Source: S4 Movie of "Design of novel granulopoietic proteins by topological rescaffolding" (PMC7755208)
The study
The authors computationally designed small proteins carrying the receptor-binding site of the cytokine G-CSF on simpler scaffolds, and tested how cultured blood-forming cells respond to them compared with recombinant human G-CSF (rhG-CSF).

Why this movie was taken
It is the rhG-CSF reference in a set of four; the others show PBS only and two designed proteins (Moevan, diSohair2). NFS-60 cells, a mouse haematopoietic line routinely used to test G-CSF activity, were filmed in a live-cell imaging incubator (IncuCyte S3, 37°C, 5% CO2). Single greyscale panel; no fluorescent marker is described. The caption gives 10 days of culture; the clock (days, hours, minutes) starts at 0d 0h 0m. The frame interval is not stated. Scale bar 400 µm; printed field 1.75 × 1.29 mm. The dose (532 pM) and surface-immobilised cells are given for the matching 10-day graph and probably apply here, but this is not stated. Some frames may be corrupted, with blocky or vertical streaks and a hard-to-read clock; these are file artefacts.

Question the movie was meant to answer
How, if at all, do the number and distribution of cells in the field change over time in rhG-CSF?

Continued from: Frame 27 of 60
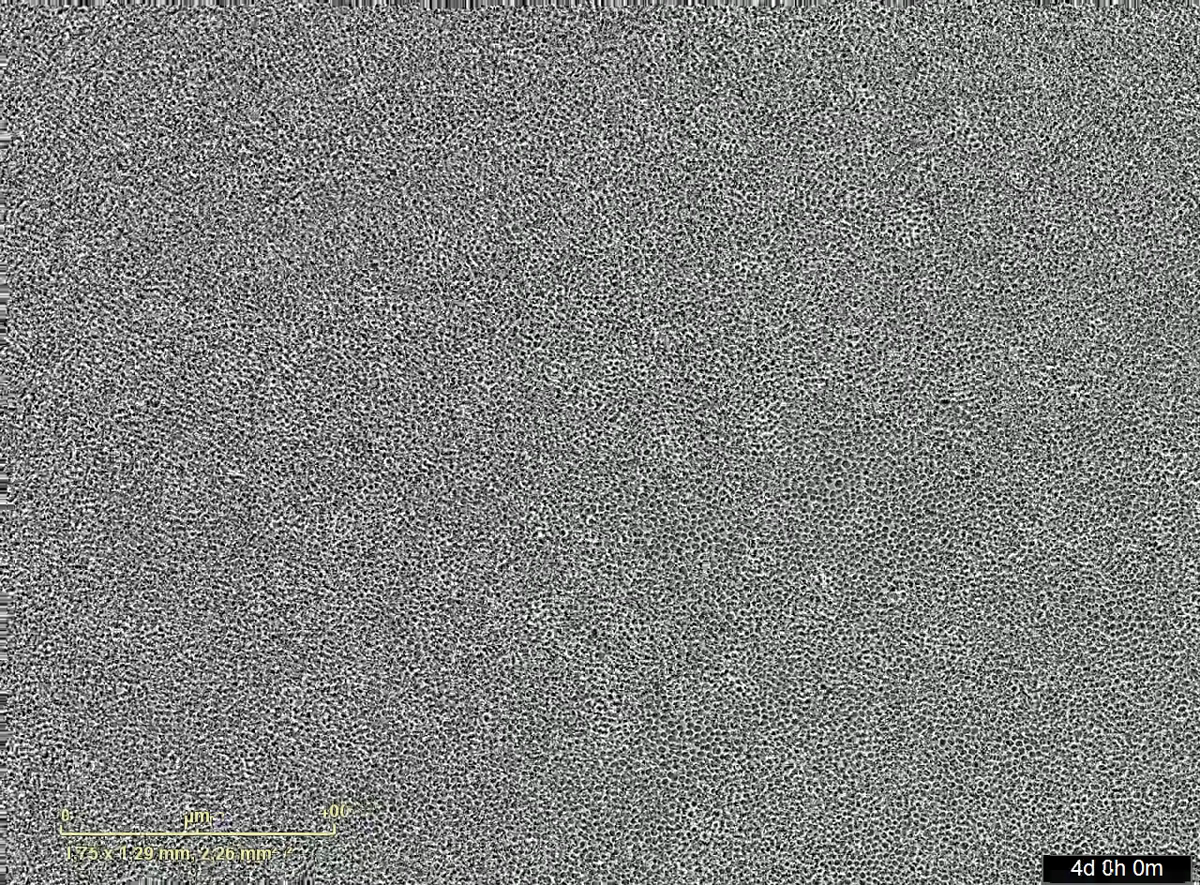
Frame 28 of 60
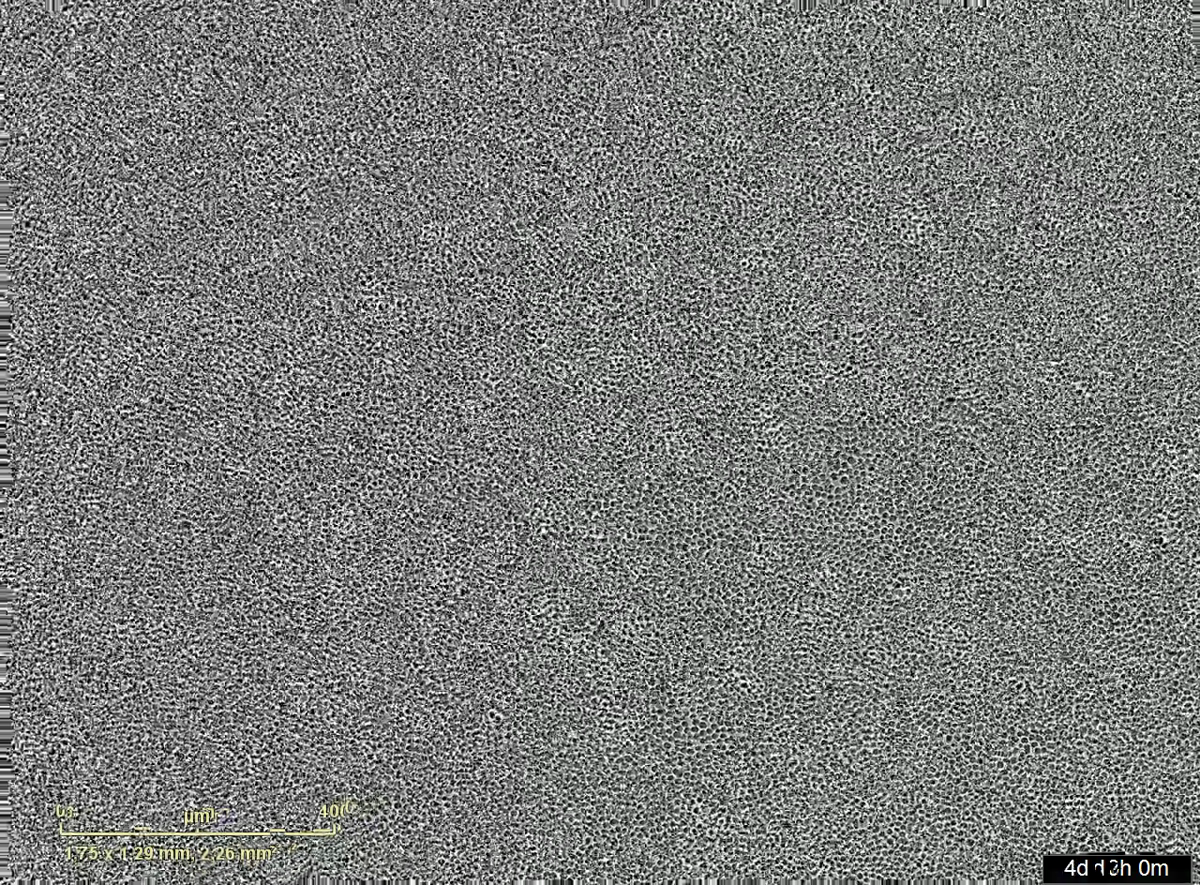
The NFS-60 population holds as a closed, crowded sheet over about 4 h (the clock is partly garbled, but probably reads 4 d 12 h), with no clear gain or loss of cells. Centre-to-centre spacing stays near 10.4 µm throughout the field. The late-filling region still contains round, separately outlined cells, while outlines elsewhere are a little weaker. Much of this view is carried over from the preceding images as compression errors build up, so it is weak evidence for what cells did during these hours and gives no support for a general second layer.

No gaps, retraction or spreading debris appear, so the cells are probably being retained. Retention alone does not show that rhG-CSF is keeping them alive. Whether they are still cycling is also unresolved: division hidden by overlap, division balanced by scattered death, and arrest from crowding or nutrient depletion would all look alike here.

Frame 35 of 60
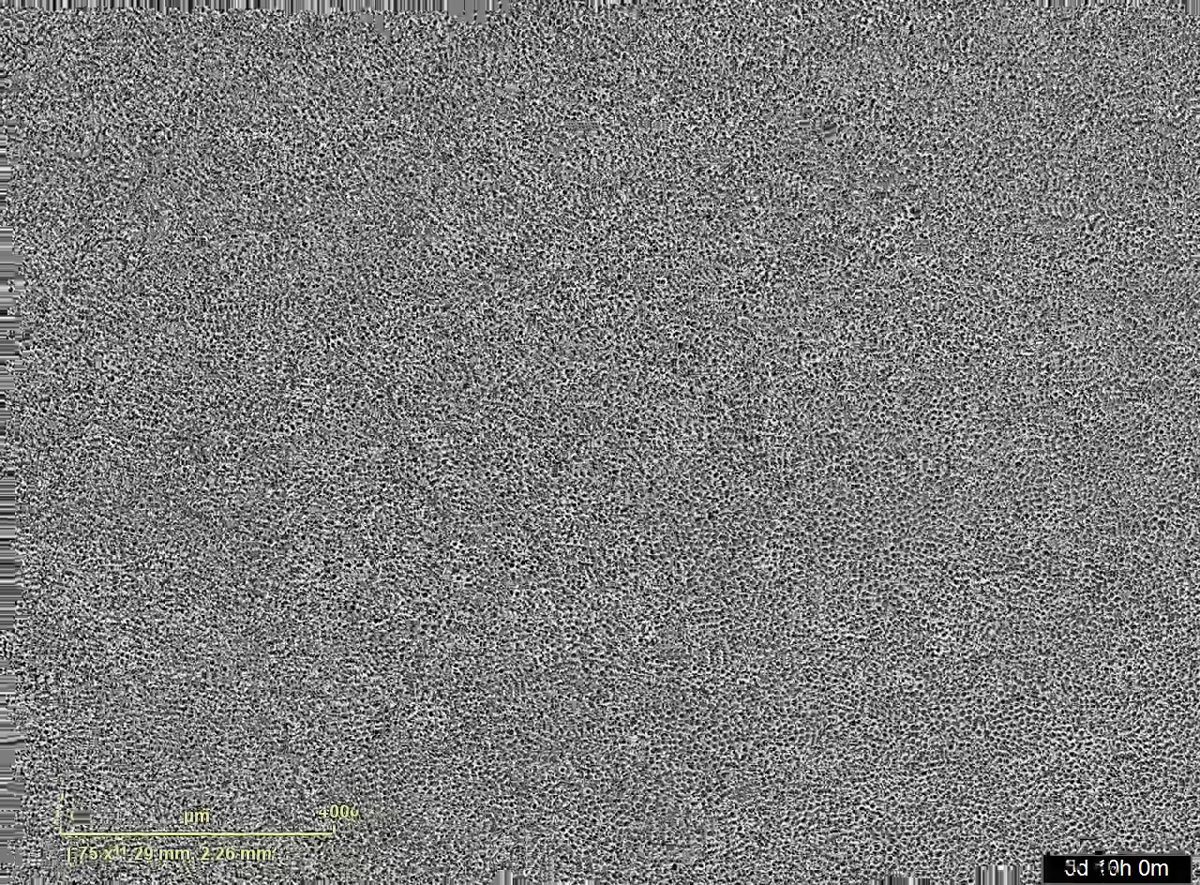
The NFS-60 population persists as a closed, tightly packed sheet at 4 d 20 h, and shows no visible gaps, retraction or clearing in the degraded views of the next 20 h (garbled clock, probably 5 d 16 h). At 4 d 20 h the image is briefly sharp, and cells can be told apart almost everywhere, including on the initially crowded side. They appear as small, closely set bodies about 10.2 µm apart from one side of the field to the other, so the original seeding gradient is now largely erased.

Outlines then fade gradually, most likely as compression errors build up, and much of the detail is carried over from the sharp view. Extensive stacking is not established, though scattered bright clusters still allow local overlap.

Continued occupancy shows that cells have not detached, but retained cells need not all be alive. A stable sheet may mean slowed cycling from crowding or nutrient depletion, or division balanced by loss, and these frames cannot separate them.

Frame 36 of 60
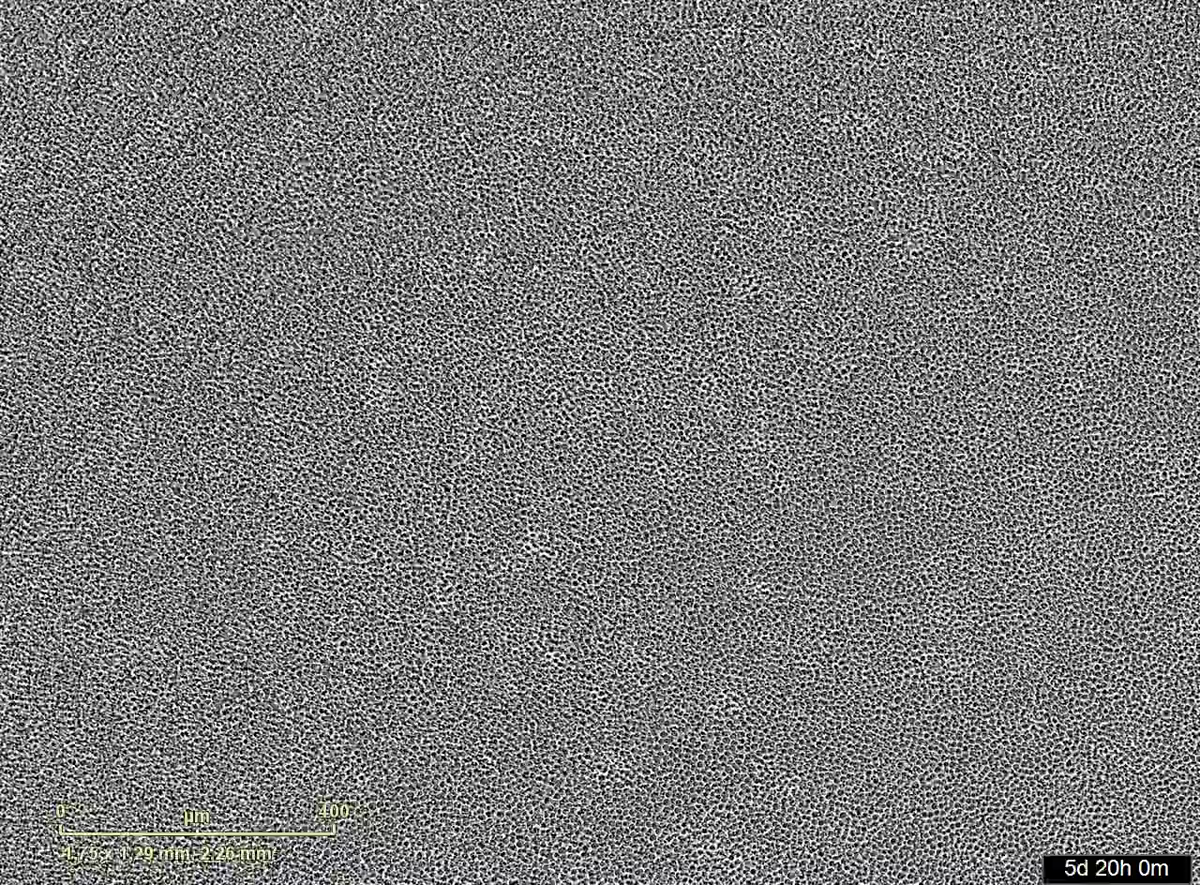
The NFS-60 cells still form a closed, densely packed sheet at 5 d 20 h, with no sign that the population changed greatly over these 4 h. The image is sharp again, and small, closely packed bodies with bright rims reappear across the field, including where outlines had dissolved. Cells could not rebuild a disordered layer so uniformly in that time, which confirms that the preceding fading was image degradation, not shrinkage or death.

Since the last sharp view a day earlier, cells have come at most about 1-2% closer together, to roughly 10.1 µm. Net packing has therefore almost stopped, although daughters leaving the plane would not be counted.

No holes or widespread fragmentation are visible, so cells are being retained. This does not by itself show continued rhG-CSF survival signalling: in the matching PBS culture, shrunken cells that do not multiply also stay in place for days. Nor can retention distinguish a slowed cell cycle from division balanced by scattered loss.

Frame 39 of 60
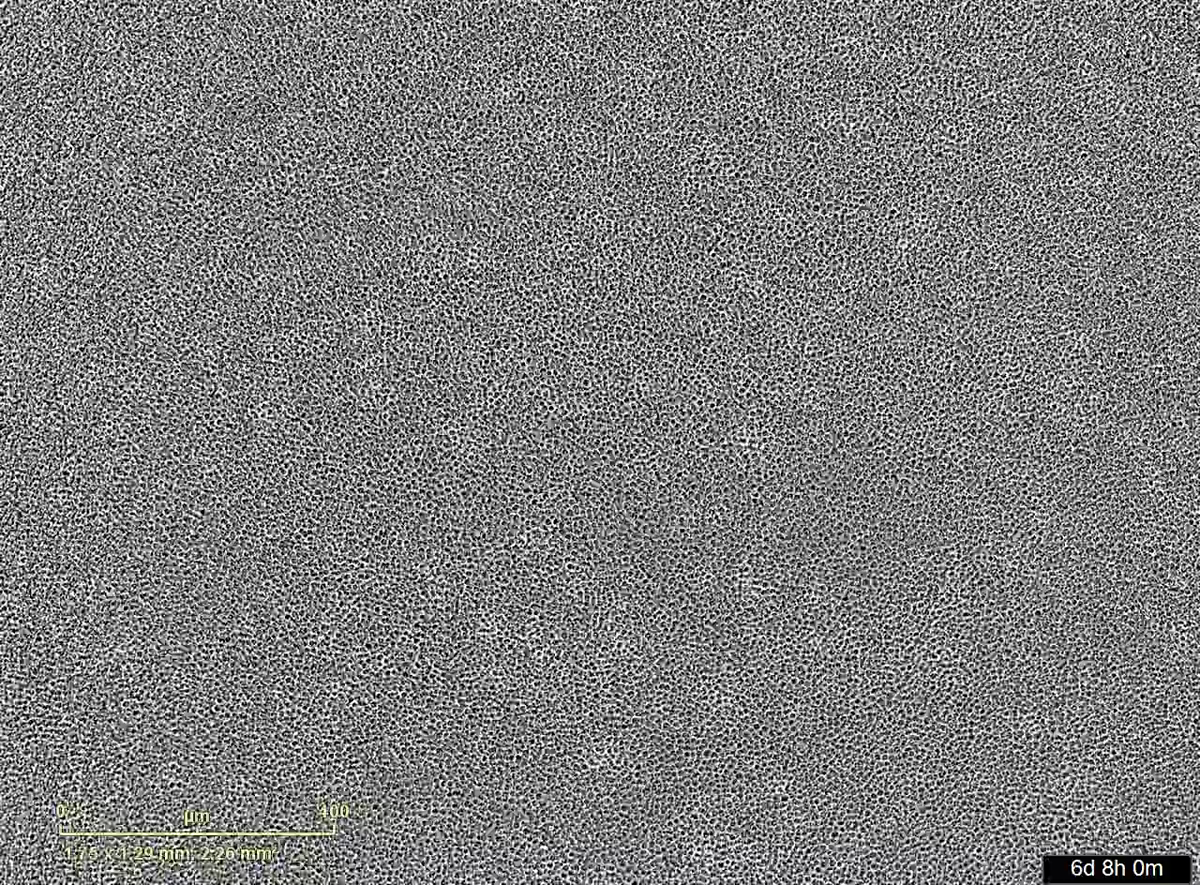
The NFS-60 population holds its closed sheet through another 12 h, to 6 d 8 h, with no clear net gain or loss of cells. Small, closely set bodies still fill the field and separate about as well as before; they lie perhaps 2-3% closer together, a difference small enough to come from image quality as much as from slight further packing or shrinkage. The flat blocks at the two intermediate times are file corruption, not cell loss, because intact cells occupy those places again by 6 d 8 h.

Several bright clusters stay in roughly the same places across the interval, while others fade or appear. That suggests crowded cells are largely confined by their neighbours, with only local rearrangement and probably some overlap.

Without holes or obvious fragmentation, the cells give no sign of mass detachment or disintegration, but this cannot show that rhG-CSF is still keeping them alive. The sheet has looked much the same since about day 5, so this view has saturated as a growth measure: slowed cycling, hidden layering and division balanced by loss all remain possible.

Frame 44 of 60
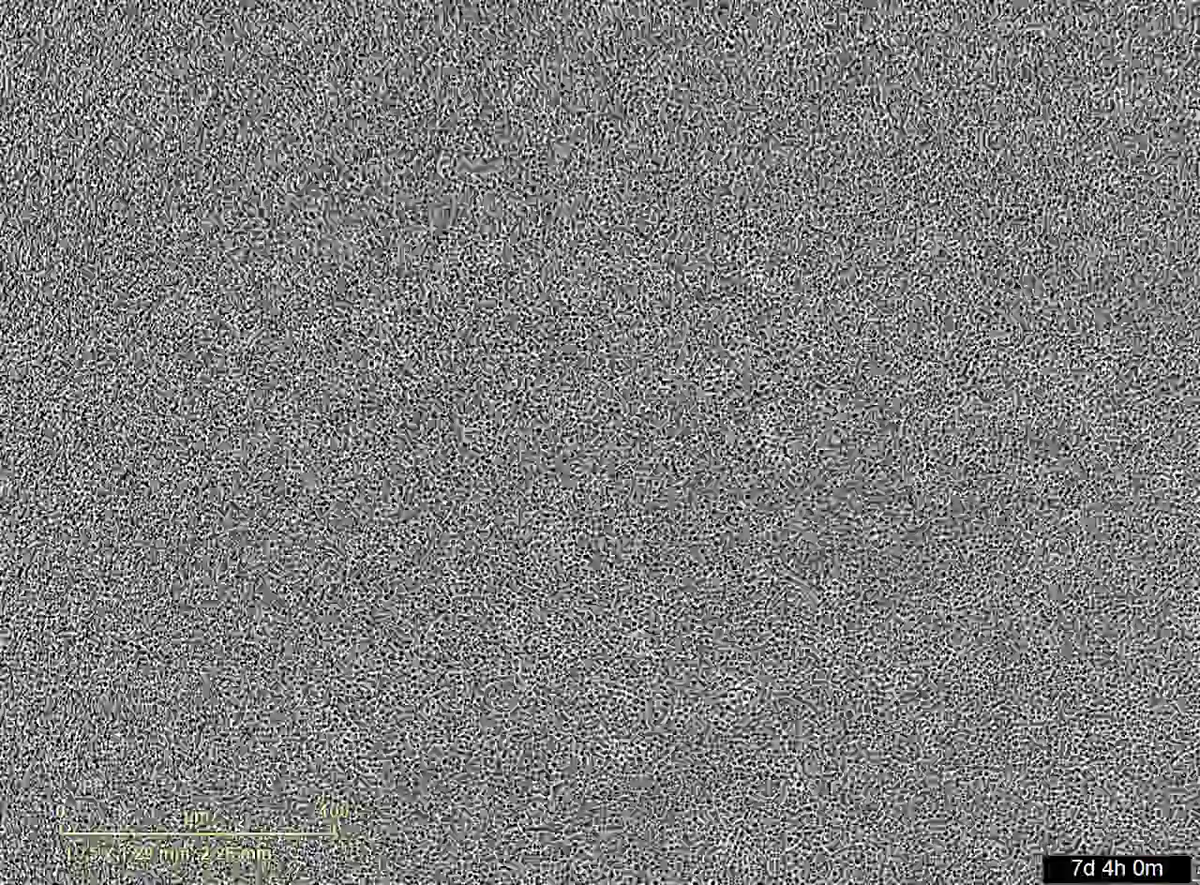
The NFS-60 cells still occupy the whole field at 7 d 4 h, with no gap, retraction or clearing over these 20 h, so there is no sign that the population has collapsed or detached. Where single bodies can still be made out, mainly away from the initially crowded side, they remain closely set, and their spacing of about 9.8 µm is unchanged from 6 d 8 h. The cells therefore show neither further packing nor a measurable shrinkage as nutrients run down. However, compression breaks up outlines over much of the sheet, worst on the crowded side, so small changes could be hidden and the streaky shapes there should not be read as elongated or dying cells.

Continued occupancy remains compatible with rhG-CSF supporting survival a week into culture, but dead cells held in place by their neighbours would not stand out here. Neither viability nor cycling can be judged from this view.

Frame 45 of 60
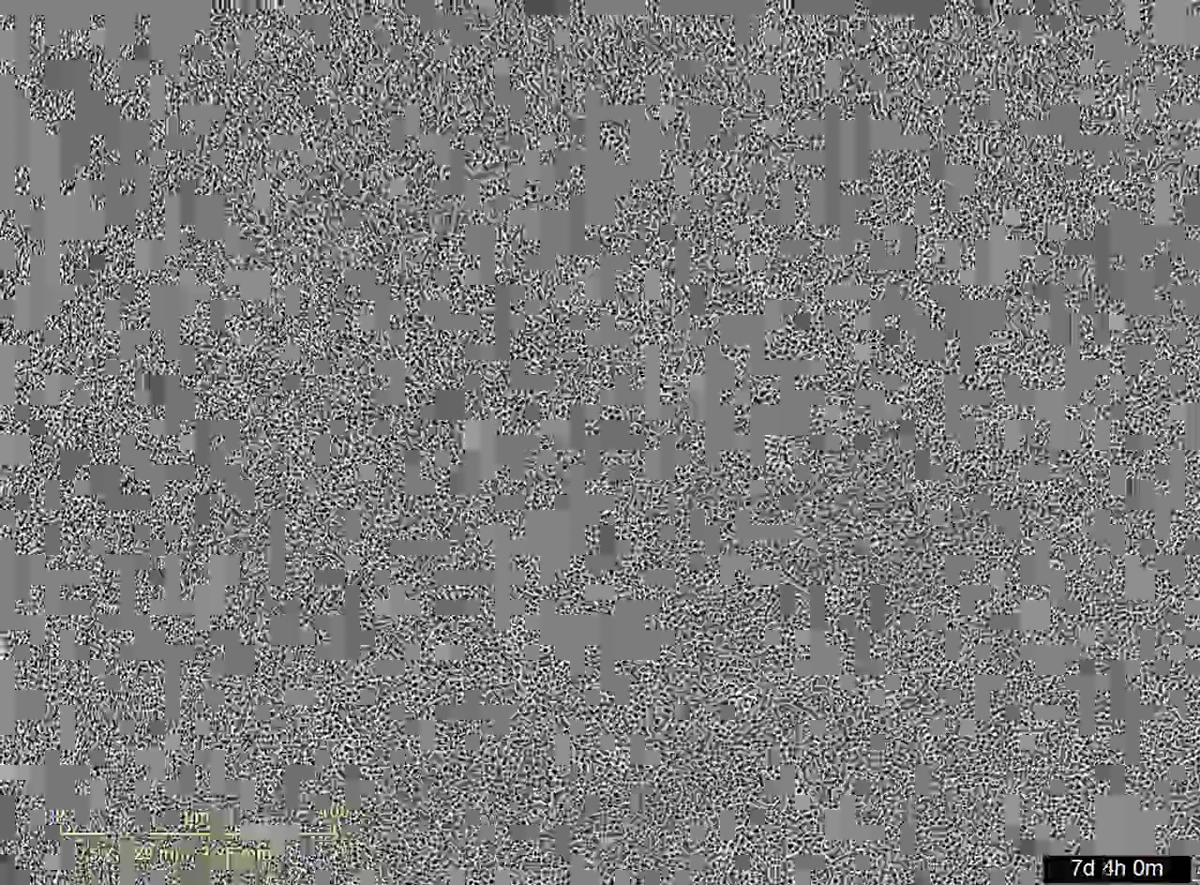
The NFS-60 population shows no readable biological change at this step. The flat, square-edged patches are file corruption, not cells detaching or dying: they follow a rigid block grid, whereas real clearings earlier in this culture were irregular and bordered by round cells. The clock still appears to read 7 d 4 h but is itself damaged, so the elapsed time is uncertain; the regular 4 h steps suggest 7 d 8 h.

Between the patches, the cells still look like a dense, closely set layer. This is compatible with continued retention under rhG-CSF, but much of that detail is carried over from the preceding image, so it is weak evidence for the sheet's present state. Cell size cannot be judged here. Survival, cycling and any scattered loss must wait for a clean view.

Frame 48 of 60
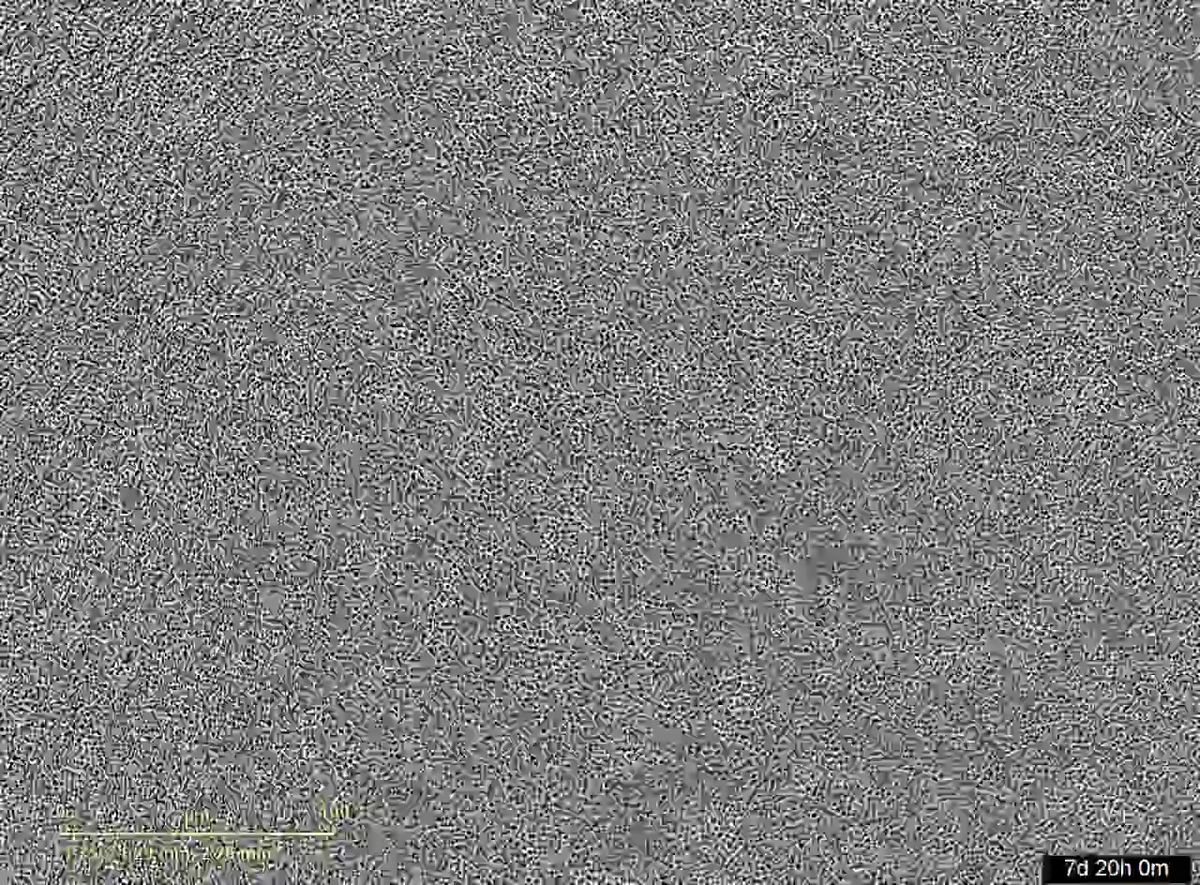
The NFS-60 cells still occupy the whole field at 7 d 20 h, so the population has neither collapsed nor detached during the 16 h since the last comparable view. Fine, closely set, cell-scale texture now fills the places that were flat at the corrupted times. Cells could not have vanished and regrown a complete sheet within hours, so those blanks were file damage, as suspected. The clock also fits regular 4 h steps, which supports about 7 d 8 h for the previous note.

Small round bodies can be picked out in places, and the texture keeps a spacing of roughly 10 µm, giving no sign of shrinkage since 7 d 4 h. Streaky compression distorts many outlines, however, so this is a rough guide only, and the softer, greyer patches cannot be read as thinning or death. Continued occupancy is compatible with rhG-CSF still supporting survival near day 8. However, slowed cycling, division balanced by loss, and dead cells held in place by neighbours would look alike here.

